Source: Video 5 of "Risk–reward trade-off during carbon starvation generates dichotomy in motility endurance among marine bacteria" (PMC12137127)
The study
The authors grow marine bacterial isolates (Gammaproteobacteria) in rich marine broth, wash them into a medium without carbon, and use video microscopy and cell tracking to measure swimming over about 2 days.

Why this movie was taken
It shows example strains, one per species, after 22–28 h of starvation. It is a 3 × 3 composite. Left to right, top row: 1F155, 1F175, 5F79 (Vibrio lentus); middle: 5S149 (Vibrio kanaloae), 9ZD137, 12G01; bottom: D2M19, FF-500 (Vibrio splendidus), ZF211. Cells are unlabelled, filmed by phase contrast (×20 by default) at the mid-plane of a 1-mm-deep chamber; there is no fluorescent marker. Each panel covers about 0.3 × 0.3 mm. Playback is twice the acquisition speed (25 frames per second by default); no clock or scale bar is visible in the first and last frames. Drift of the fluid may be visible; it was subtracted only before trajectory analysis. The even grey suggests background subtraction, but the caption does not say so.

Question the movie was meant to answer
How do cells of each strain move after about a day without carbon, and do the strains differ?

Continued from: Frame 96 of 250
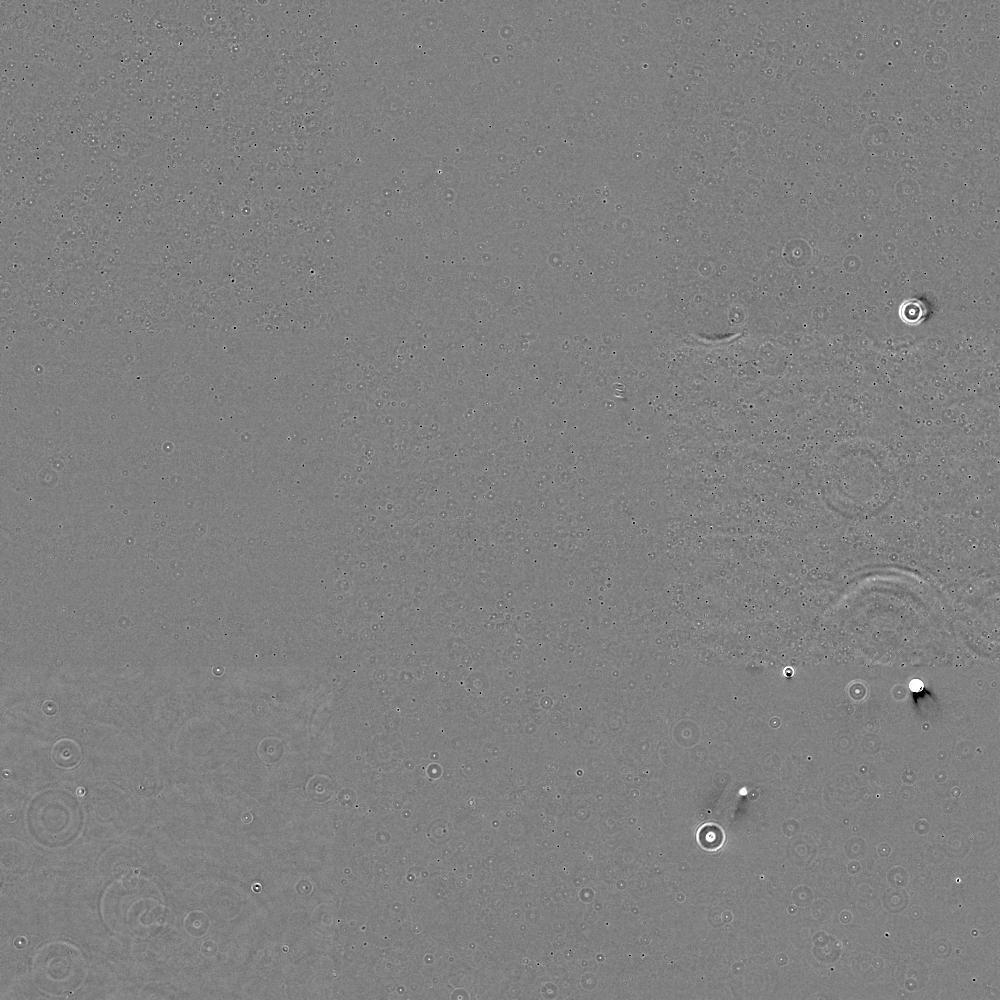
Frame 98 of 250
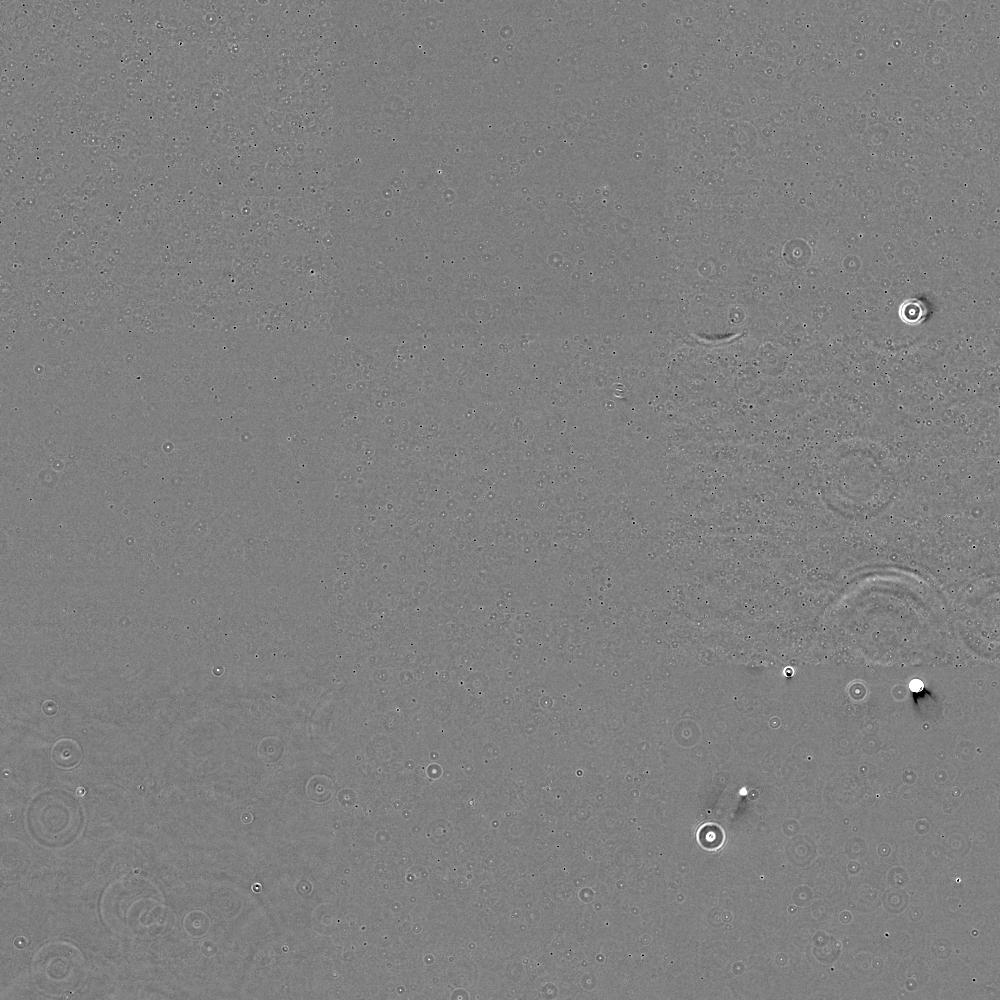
Motility did not visibly change over this 0.08 s, and the sharply focused cells of 1F175, which I had not assessed separately before, also show no swimming. Several of them, along with distinct cells of 9ZD137, 5F79 and 12G01, keep their places through consecutive frames. A 40 µm/s swimmer would have moved about 1.6 µm per frame and 3 µm in all, a small but detectable shift with no time to swim out and back. These cells' flagella are therefore probably giving little thrust at this moment. The interval is too short to rule out swimming below about 10 µm/s, or to tell a brief pause from lasting shutdown.

No sharp cell of 1F175 or D2M19 leaves the focal plane in this time. Small changes in the contrast of faint cells between two frames are within the image noise and say nothing about swimming.

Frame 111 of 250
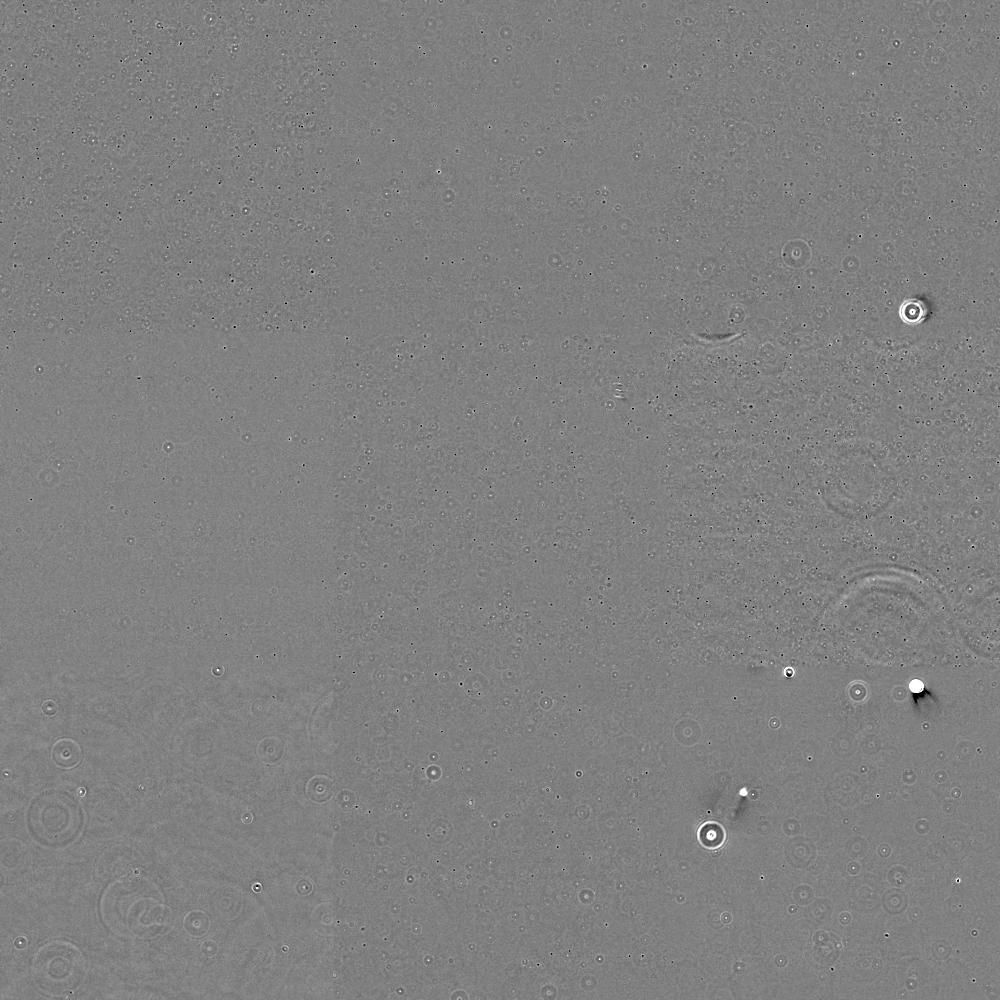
Motility did not visibly change over this roughly 0.5 s, and the cells that can be followed remain suspended without swimming. In 5S149 the distinct cells hold their spacing at every step, as do several dark cells along the adjoining edge of 9ZD137. A 40 µm/s swimmer would have covered about 21 µm, whereas these cells shift by well under 1 µm, and mostly together. That limits their net speed to a micrometre or two per second, below the 10 µm/s that the previous interval could not exclude, so weak but steady swimming is now unlikely for them. Their motors are probably stopped or giving almost no thrust.

The movement that remains is slow shared drift: the cells of FF-500 go about 0.8 µm in one direction, and the large ringed body in ZF211 a little over 1 µm in another. The ringed bodies of D2M19 hold position. The crowds of 1F155 and 12G01 show no swimming path either.

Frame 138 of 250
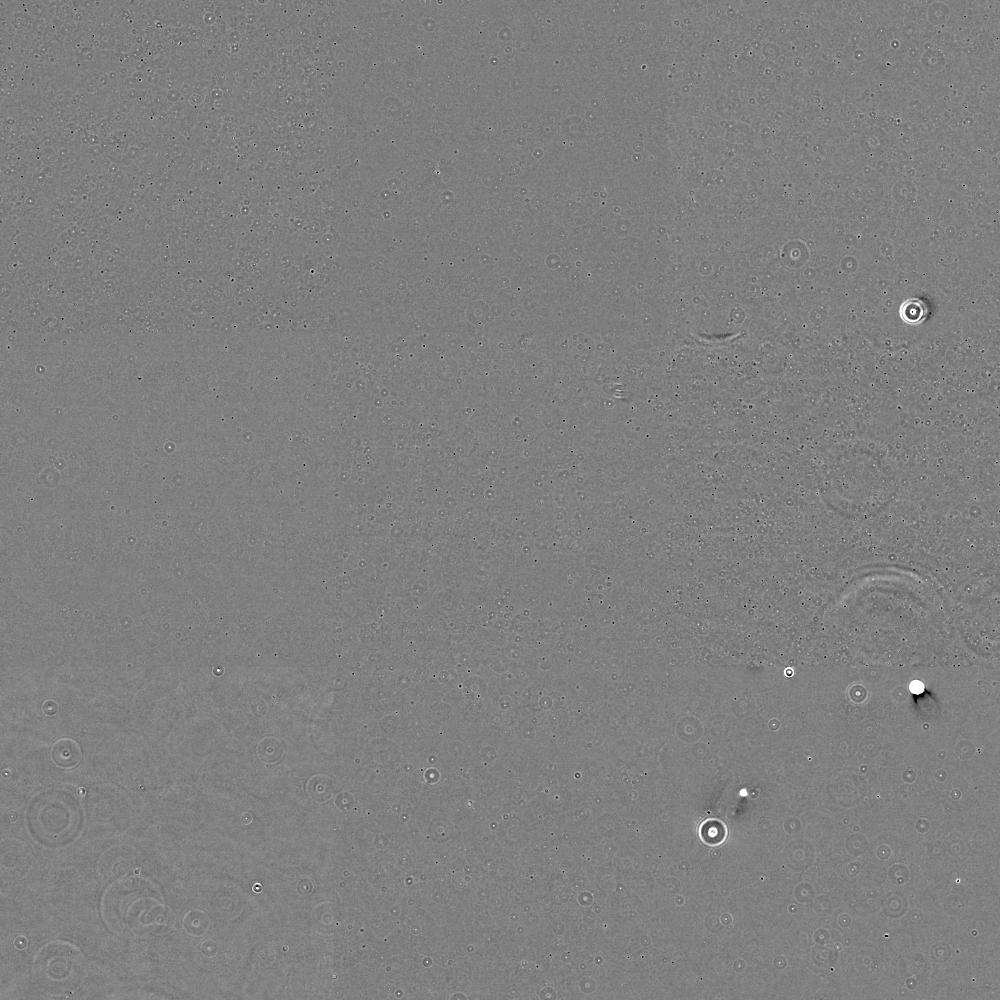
The cells that can be followed still do not swim, and this longer interval of about 1.1 s makes a brief pause less likely. In 9ZD137, sharply focused cells, including a tight trio, keep their arrangement at every step. FF-500 (V. splendidus) can now be judged better: its small in-focus cells also keep their arrangement, where a 40 µm/s swimmer would have covered about 43 µm. They shift about 1.6 µm, nearly all in the same direction, so the fluid is carrying them; once this shared motion is set aside each cell has jiggled by only about half a micrometre, the scale of diffusion. Their flagella are probably giving almost no thrust.

A large ringed object in FF-500 drifts the same way as its neighbours but farther, about 3 µm, and the ringed body in ZF211 moves a similar distance. Flow that differs with depth probably explains both better than propulsion. The crowds of 1F155 and 12G01 show no swimming path either.

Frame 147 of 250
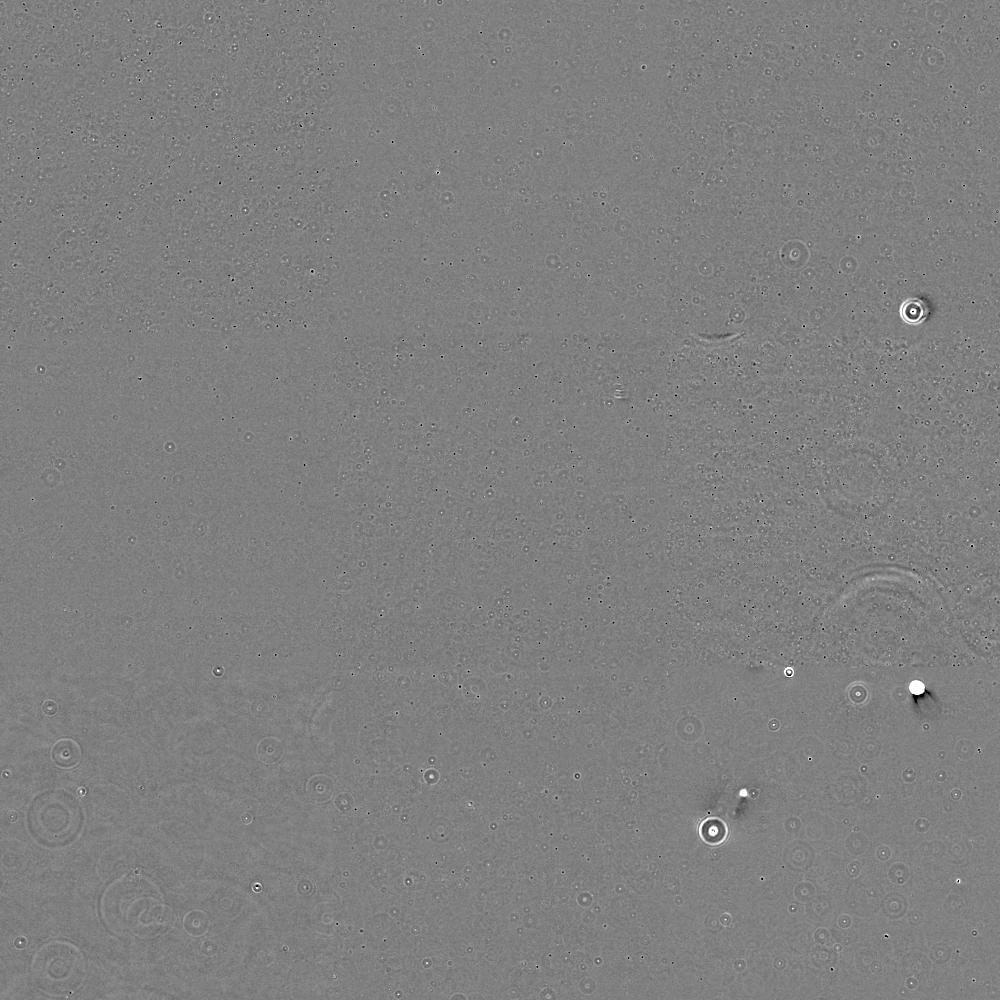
Motility did not visibly change over this roughly 0.36 s, and the cells that can be followed remain suspended without swimming. In 5S149 and along the neighbouring edge of 9ZD137, sharply focused cells keep their places and spacing at every step, where a swimmer at 40 µm/s would have covered about 14 µm. Diffusion alone would move such cells less than 1 µm, so their flagella are probably still giving almost no thrust.

D2M19 gives the same picture, since its compact bodies and smaller ringed ones all stay put. The evidence is thinner there: the widest rings may be larger particles or optical dirt, and only about half as many sharp cells can be seen as at the start. Loss of cells need not be the cause, because background subtraction gradually removes objects that barely move, and these have crept less than about 2 µm. The large ringed body in ZF211 shifts about 1 µm, again slow flow.

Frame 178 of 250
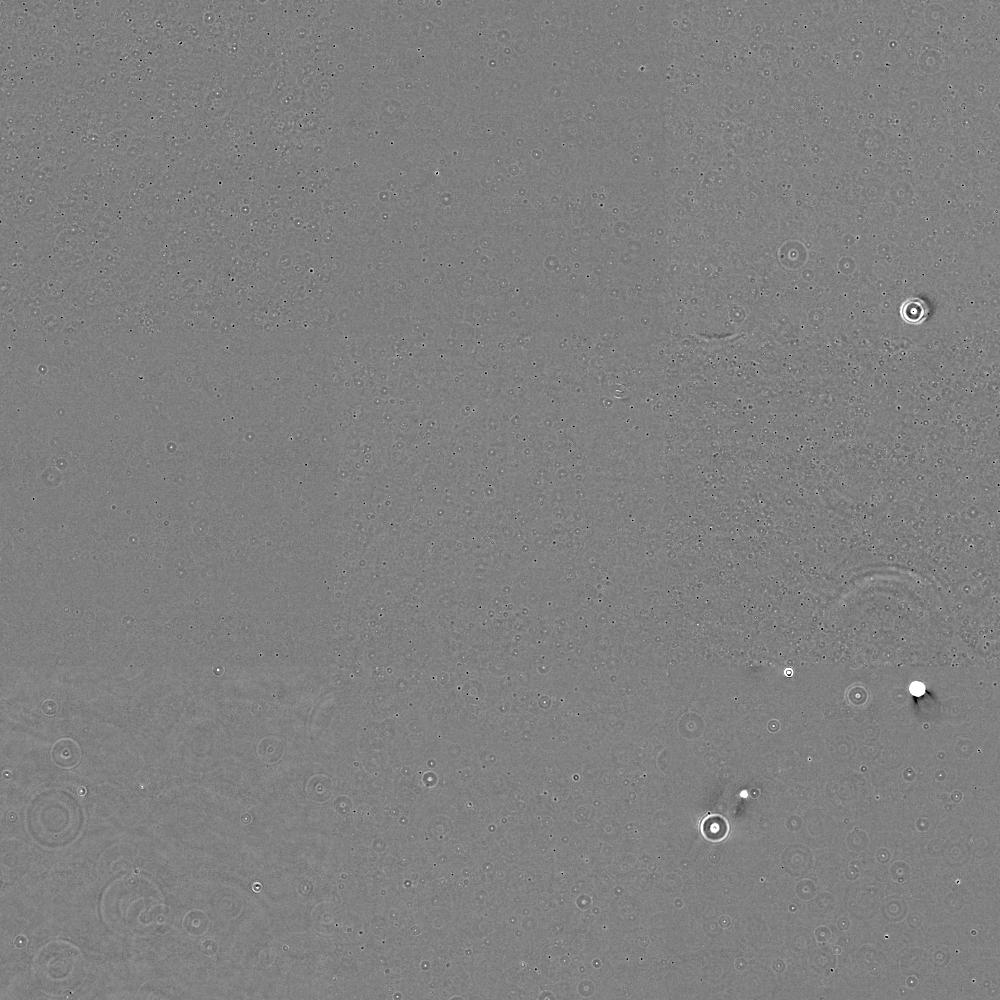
Motility did not visibly change over this roughly 1.2 s, and the small in-focus cells of ZF211 can now be judged better: away from the large bodies, all the sharp ones stay suspended without swimming. They keep their places among their neighbours, where a swimmer at 40 µm/s would have crossed about 50 µm, a sixth of the panel, and their flagella are probably giving almost no thrust. Distinct cells of 5S149 and 1F175 also keep their spacing while drifting together by about 1–1.5 µm.

Slow currents account for what movement there is. Cells and ringed objects in FF-500 creep the same way by about 2–3 µm. In ZF211 the large ringed body moves about 3 µm one way while brighter bodies shift slightly the other way. Currents that differ with depth probably explain this, although attached cells pushing an aggregate cannot be excluded. The crowds of 1F155 and 12G01 show no swimming path.

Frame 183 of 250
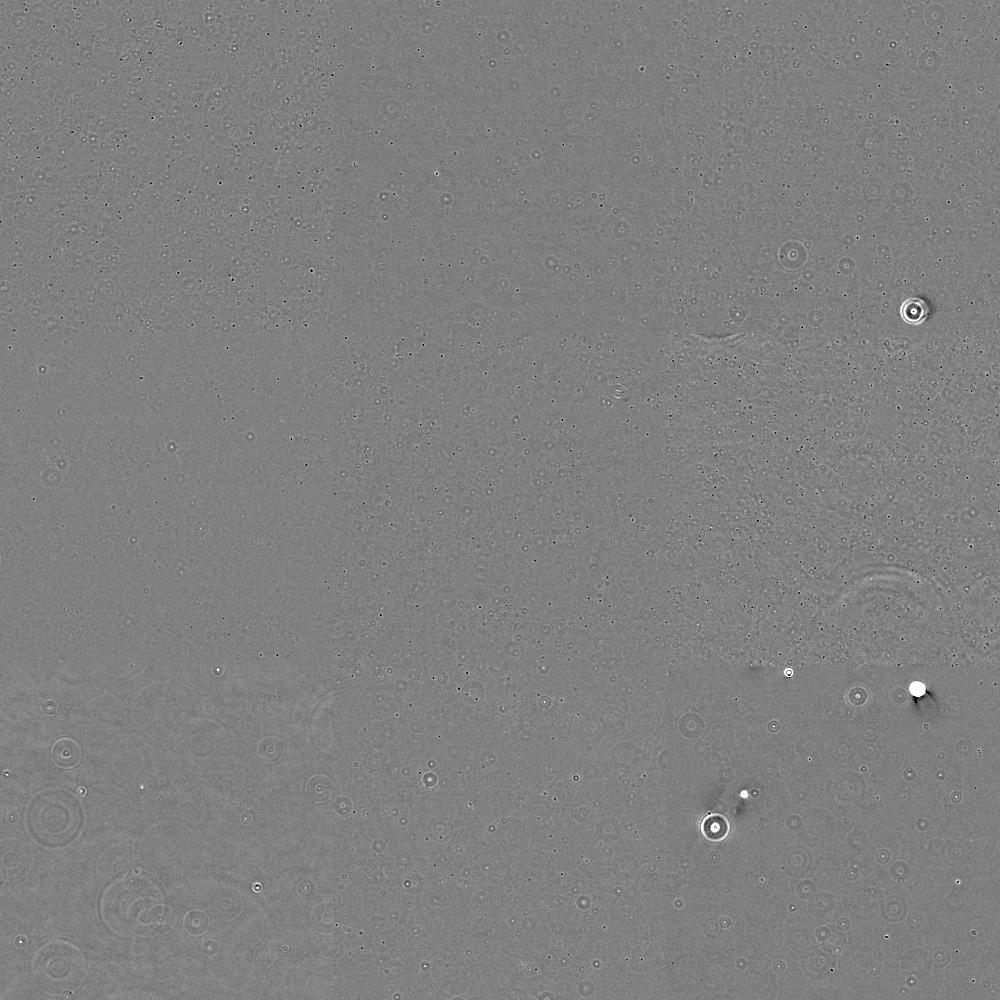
Motility did not visibly change over this roughly 0.2 s, and the cells that can be followed remain suspended without swimming. In 12G01, the dark in-focus cells, including those in the denser upper and outer parts of the panel, keep their places and spacing from frame to frame, as do the small dark cells of 5F79 around its large ringed body. A 40 µm/s swimmer would have gone about 8 µm, so these cells' flagella are probably still giving little useful thrust. That extends the 12G01 evidence to its whole crowd of sharp cells, about 150 of them, practically all of which are found again; only the faintest, close to the noise, cannot be followed one by one.

The large bodies of 5F79 and ZF211 also hold position to within about a micrometre, so the weak currents seen earlier add little over so short a time. The interval is too brief to exclude slow swimming or a pause.

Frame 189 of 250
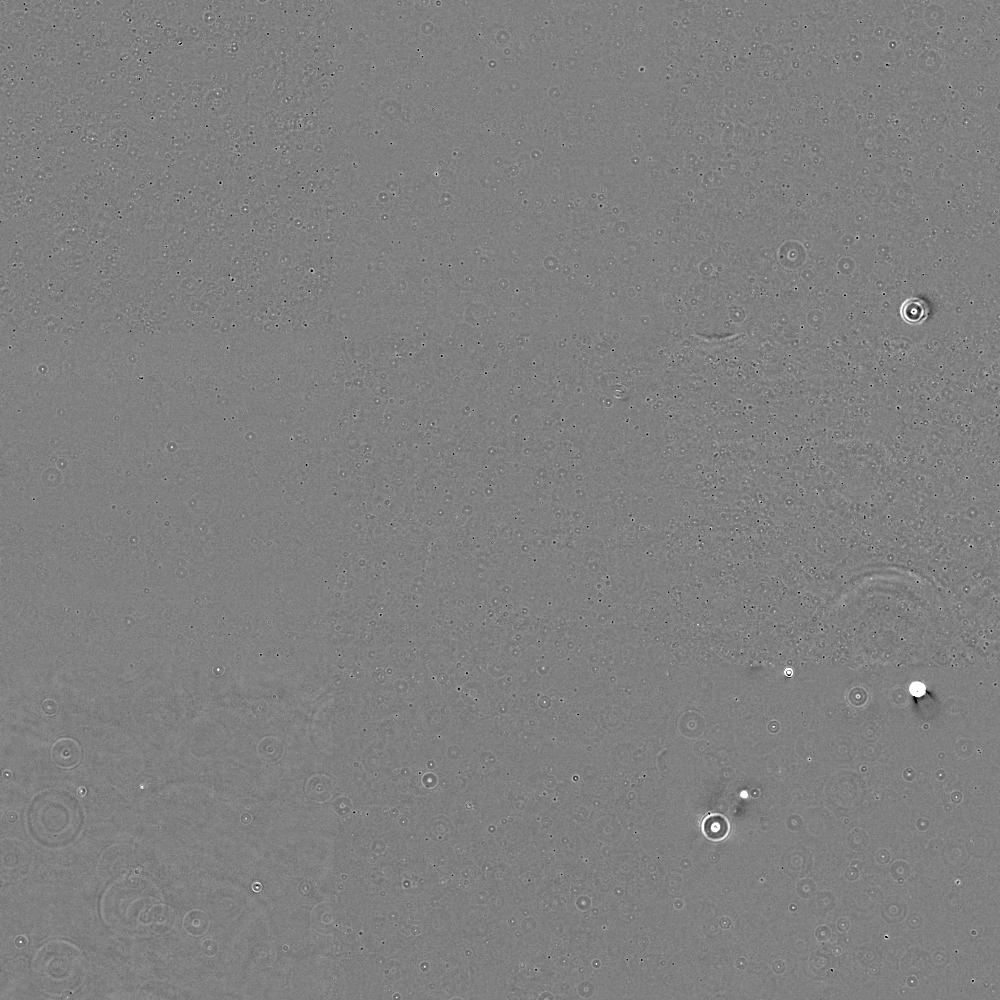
Motility did not visibly change over this roughly 0.24 s, and the cells that can be followed remain suspended without swimming. Sharply focused cells of 5F79 (V. lentus) and the dark cells of neighbouring 12G01 keep their places and spacing at every step, where a swimmer at 40 µm/s would have gone about 10 µm. Several ringed, out-of-focus bodies in 5F79, the smaller ones probably cells, also keep their ring size as well as position. Ring size depends on distance from the focal plane, so they are not clearly swimming up or down either, although small depth changes would be missed. Their flagella are probably still giving little useful thrust.

The faint rings low in 5F79, around its large body, are present at the same sites throughout, so none has arrived. In 1F155 and 12G01 nearly every sharp cell is found again, and none moves off along a path.

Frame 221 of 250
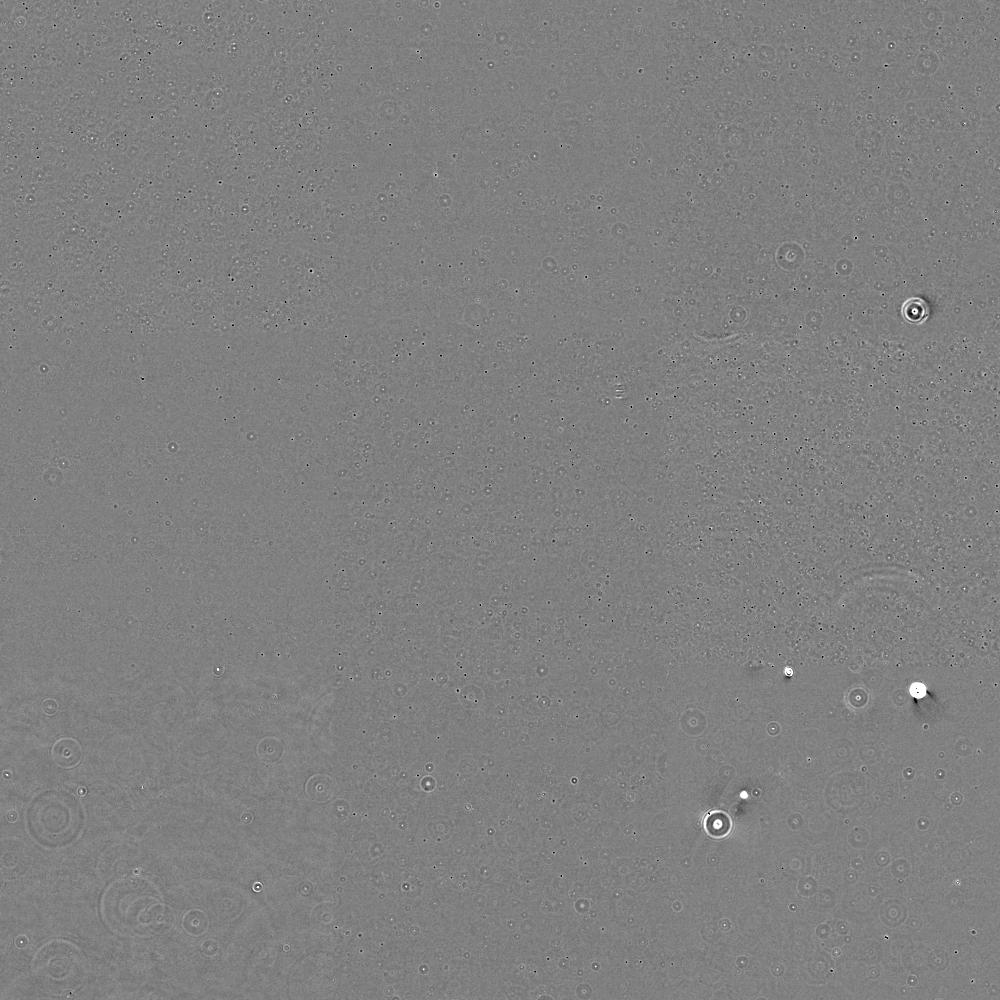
The cells that can be followed still do not swim over this longer interval of about 1.3 s, and that includes the distinct cells of 1F155. In the part of its panel bordering 1F175 and 5S149, its sharpest cells keep their arrangement at every step, as do small cells of 1F175 and 9ZD137, where a 40 µm/s swimmer would have covered about 50 µm. Their flagella are probably giving almost no thrust, and a brief pause shared by so many cells is unlikely. The rest of the crowd in 1F155 and 12G01 agrees: nearly all sharp cells are found again and none traces a swimming path.

A large ringed object in FF-500 and the ringed body in ZF211 each creep 3–4 µm, a few micrometres per second, slow enough for weak currents. Separate panels are separate recordings and need not share a flow, so only opposing motion within ZF211 bears on whether currents differ with depth there.

